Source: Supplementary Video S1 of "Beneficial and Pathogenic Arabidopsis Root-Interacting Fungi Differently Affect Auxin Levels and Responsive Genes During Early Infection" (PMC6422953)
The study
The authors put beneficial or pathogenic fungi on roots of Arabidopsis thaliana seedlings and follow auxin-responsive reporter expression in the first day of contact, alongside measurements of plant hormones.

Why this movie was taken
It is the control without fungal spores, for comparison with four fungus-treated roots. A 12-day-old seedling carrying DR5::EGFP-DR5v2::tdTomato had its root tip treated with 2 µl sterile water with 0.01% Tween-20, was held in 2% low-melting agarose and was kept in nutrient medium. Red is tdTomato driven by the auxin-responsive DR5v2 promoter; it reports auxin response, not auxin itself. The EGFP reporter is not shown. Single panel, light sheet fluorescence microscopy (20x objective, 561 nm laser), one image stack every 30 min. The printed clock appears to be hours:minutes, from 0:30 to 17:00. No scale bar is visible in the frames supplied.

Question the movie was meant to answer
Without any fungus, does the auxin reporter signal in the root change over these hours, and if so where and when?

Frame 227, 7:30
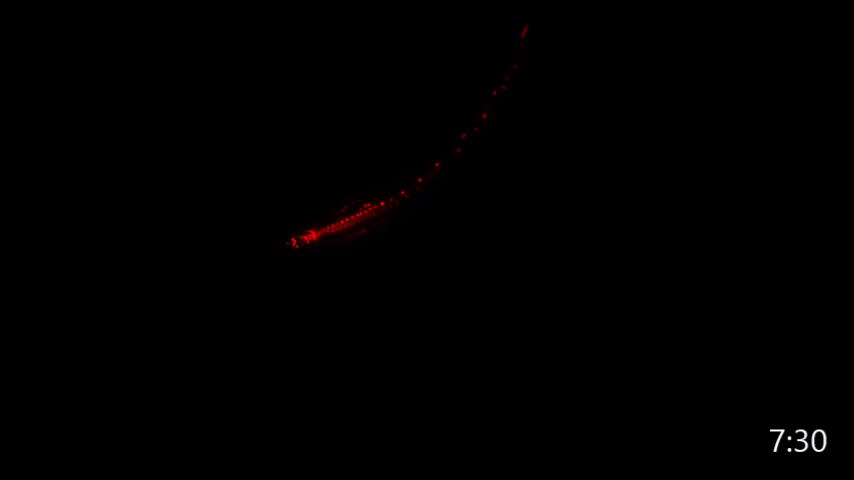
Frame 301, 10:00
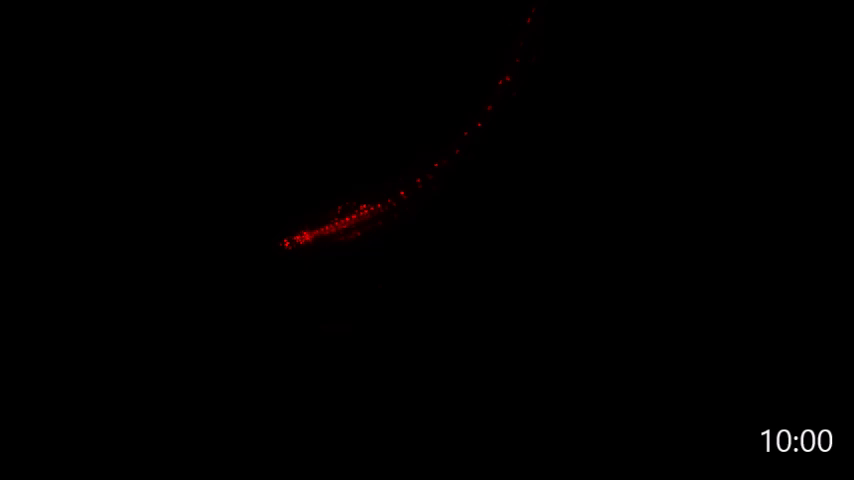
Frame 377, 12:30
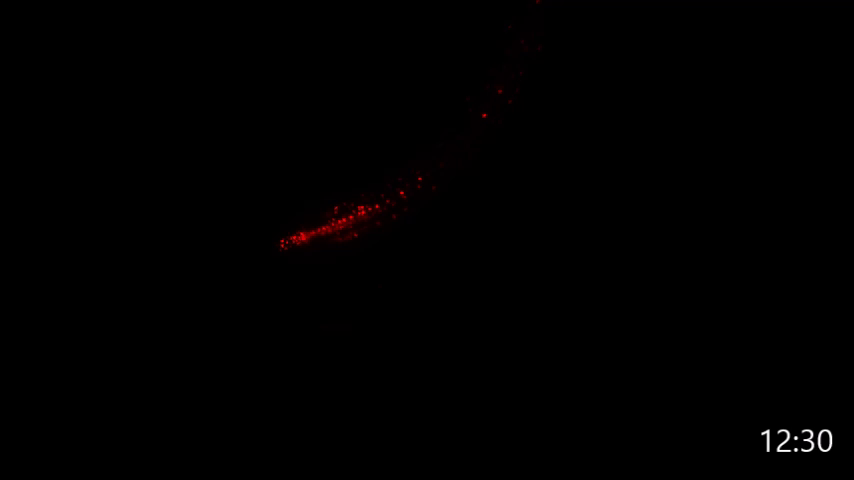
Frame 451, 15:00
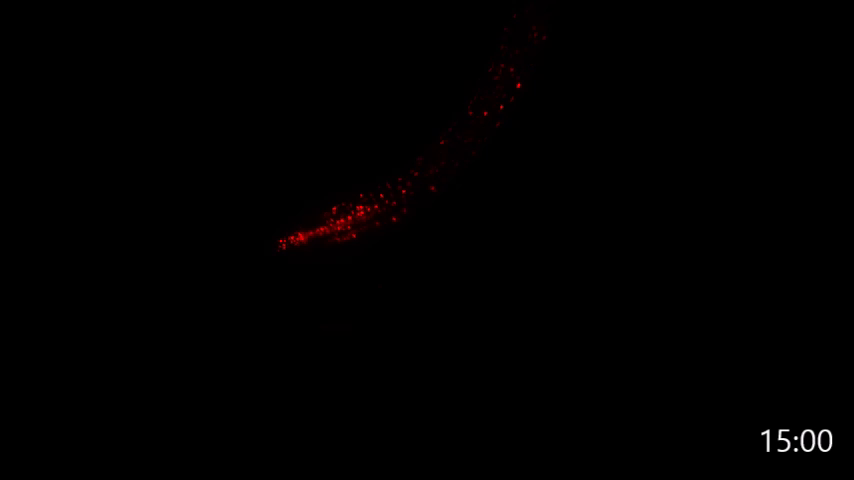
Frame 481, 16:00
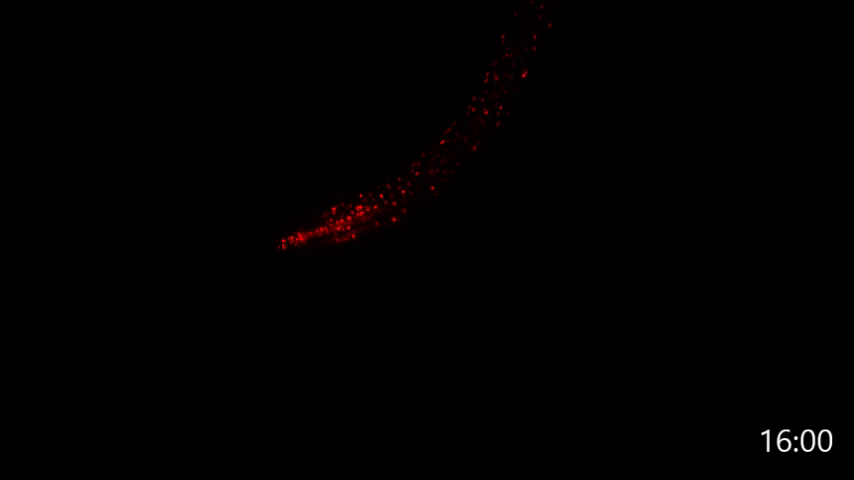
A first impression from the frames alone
Nearly synchronous, file-ordered loss of central-file nuclei as the tip stalls. Seen: between 10:00 and 11:00 about five tdTomato-positive nuclei spread over a long axial stretch vanish. They do not go in tip-to-shoot order. By 10:30 two nuclei on one side of the central line are missing, while those interleaved on the other side remain. By 11:00 most of the latter have faded to background too. Nuclei just tipward stay bright. The loss falls around the time tip advance drops to almost nothing. Known: Arabidopsis roots have two protoxylem strands, and vessel cells lose their nuclei when the vacuole ruptures. Inference: this could be two protoxylem strands dying in quick succession. A developmental front fed by cell production would normally take cells one at a time along a file, so near-synchrony suggests a shared trigger such as growth arrest, stress or loss of tension. Reporter shutdown is unlikely because a stable nuclear protein should fade slowly. A local sample shift in depth remains the main alternative.

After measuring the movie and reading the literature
Central root nuclei vanish in a brief burst
In one untreated Arabidopsis root, 6 of 12 followed central nuclei (4 of them beyond doubt) went dark within two successive half-hour steps after hours of steady glow, probably because xylem cells were dying, though neither the cell type nor the death was tested.

A sparse string of glowing nuclei runs up the centre of this control root. For hours they hold their brightness; then some go out. Of 12 central nuclei followed, six vanish between 10:00 and 11:00: three by 10:30 and three more by 11:00. Four of these are secure, since they were stationary and isolated. The other two had been migrating and are probable only.

What could not be tested comes first. There is no xylem or wall marker, no EGFP channel, no z-stack, no faster sampling and no second control root. Cell identity, death and cause are therefore inferred.

What is seen is robust. The secure four drop to 4-9% of their brightness in one step while other central nuclei stay at 0.73-1.40. They do not fade, widen or drift beforehand. That is wrong for bleaching or for an auxin reporter being switched off, and right for a nucleus breaking open: an NLS-tdTomato marker has been used to film this in dying root-cap cells. The place, about 0.65-1.05 mm behind the tip, suits maturing protoxylem. Four later losses come singly and run tipward on each side, as a maturation front would. I put xylem death at about 60%. The main artefact is depth: if planes lie 20 um apart with a 6.68 um sheet, nuclei might fall between them.

The stronger parts of the claim weaken under test. Sorting by file gives p=0.10 for six nuclei and 0.33 for the secure four, and nuclei at s=120, 190 and 211, at similar offsets to the first group, survive the burst. Bunching is unlikely for all ten losses (p=0.013 within 10-17 h) but not for the secure set (p=0.20). The root did not stall at that moment; it had already slowed by about 5:30.

Video 2 adds 4 of 9 followed nuclei lost in two neighbouring pairs, about 3.5 h apart, from shoot to tip. One faded over two steps, one was dim, and two files cannot be separated, so it supports a front more than a file-wise burst. Videos 3 to 5 cannot test it.

The paper does not mention the loss. Its 12 h control panel shows a sparser line than at 6 h, without comment. Protoxylem nuclear loss is established; the nearest paper follows it along strands. What is new is only its timing in one living root: a likely case of a known process, with the burst suggestive and its trigger untested.

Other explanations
1. Depth sampling, about 15%. A 6.68 um sheet and '20 um z-thickness' could leave gaps if that is plane spacing. For: nuclei on one side vanish together. Against: no blurring or dimming beforehand, sideways movement of 1 px or less in the two intervals before loss, neighbours steady. Unblurred loss does not wholly exclude it, since thin planes can drop a nucleus sharply. Only the stacks can settle it.

2. Stress or light-damage death of other stele cells, about 14%. For: slow root, later ectopic reporter signal. Against: neighbouring nuclei intact.

3. Nuclear migration, about 5% for the secure four, higher for s=86 and 92. Migration is real in this root. No matching arrival seen for the four.

4. Reporter shutdown, about 3%. More than 90% loss in one step is too quick for turnover of a stable protein (established knowledge; the protein's half-life here was not measured).

5. Bleaching, exposure or splice, under 1%. Whole-strip signal 717, 714, 705 at 10:00-11:00.

6. Chance bunching of an ordinary tipward front. This rivals the synchrony, not death. It stands if only secure nuclei and the 10-17 h window are used (p=0.20).

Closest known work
Nearest: PMC5665488 (opened by passages). It follows nuclear disintegration along protoxylem strands with PASPA3::H2A-GFP, and a gradient of vacuolar stages. Same: protoxylem nuclei are lost at the end of differentiation. Differs: in the passages read, no time-lapse of loss order or grouped loss. What is left as new is only the timing in one living root: 4 secure, 6 probable, within an hour.

PMC7615778 (opened by passages): films nuclear breakdown in dying root-cap cells, including with NLS-tdTomato. Same: fast nuclear loss. Differs: other tissue, no grouping.
PMC6313916 (opened by passages): wounding brings protoxylem maturation nearer the tip; static.
PMC9545557 (opened by passages): lignified xylem cells lack nuclei, while 3 of 5 examined gap cells keep a localised nuclear stain; static.
PMC13300488 (opened by passages): death-linked nuclease expression; no timing.
Ten searches showed no report of grouped protoxylem nuclear loss in a living root; they match titles and abstracts only.

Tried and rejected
Exposure, splice, bleaching: rejected.
Defocus before loss: spot-width fits on the secure four and four control nuclei show none.
Migration: rejected for the secure four, not for s=86 and 92.
Growth stall at the moment of loss: rejected.
File-wise order as a statistical result: not established.
Clustering: my earlier p values used nine losses; recounted with ten and with eight, they weaken.
Video 2: automatic end-of-track search listed only two of its four central losses (s=142, 158); s=142 faded over two steps (67, 24, 4), s=123 was dim, and the s=177 window kept a residue of about 33. Chance of two such pairs is 0.07. Lateral offset falls steadily along s there, so two files cannot be told apart.
The first view_frames crop missed most of the root.

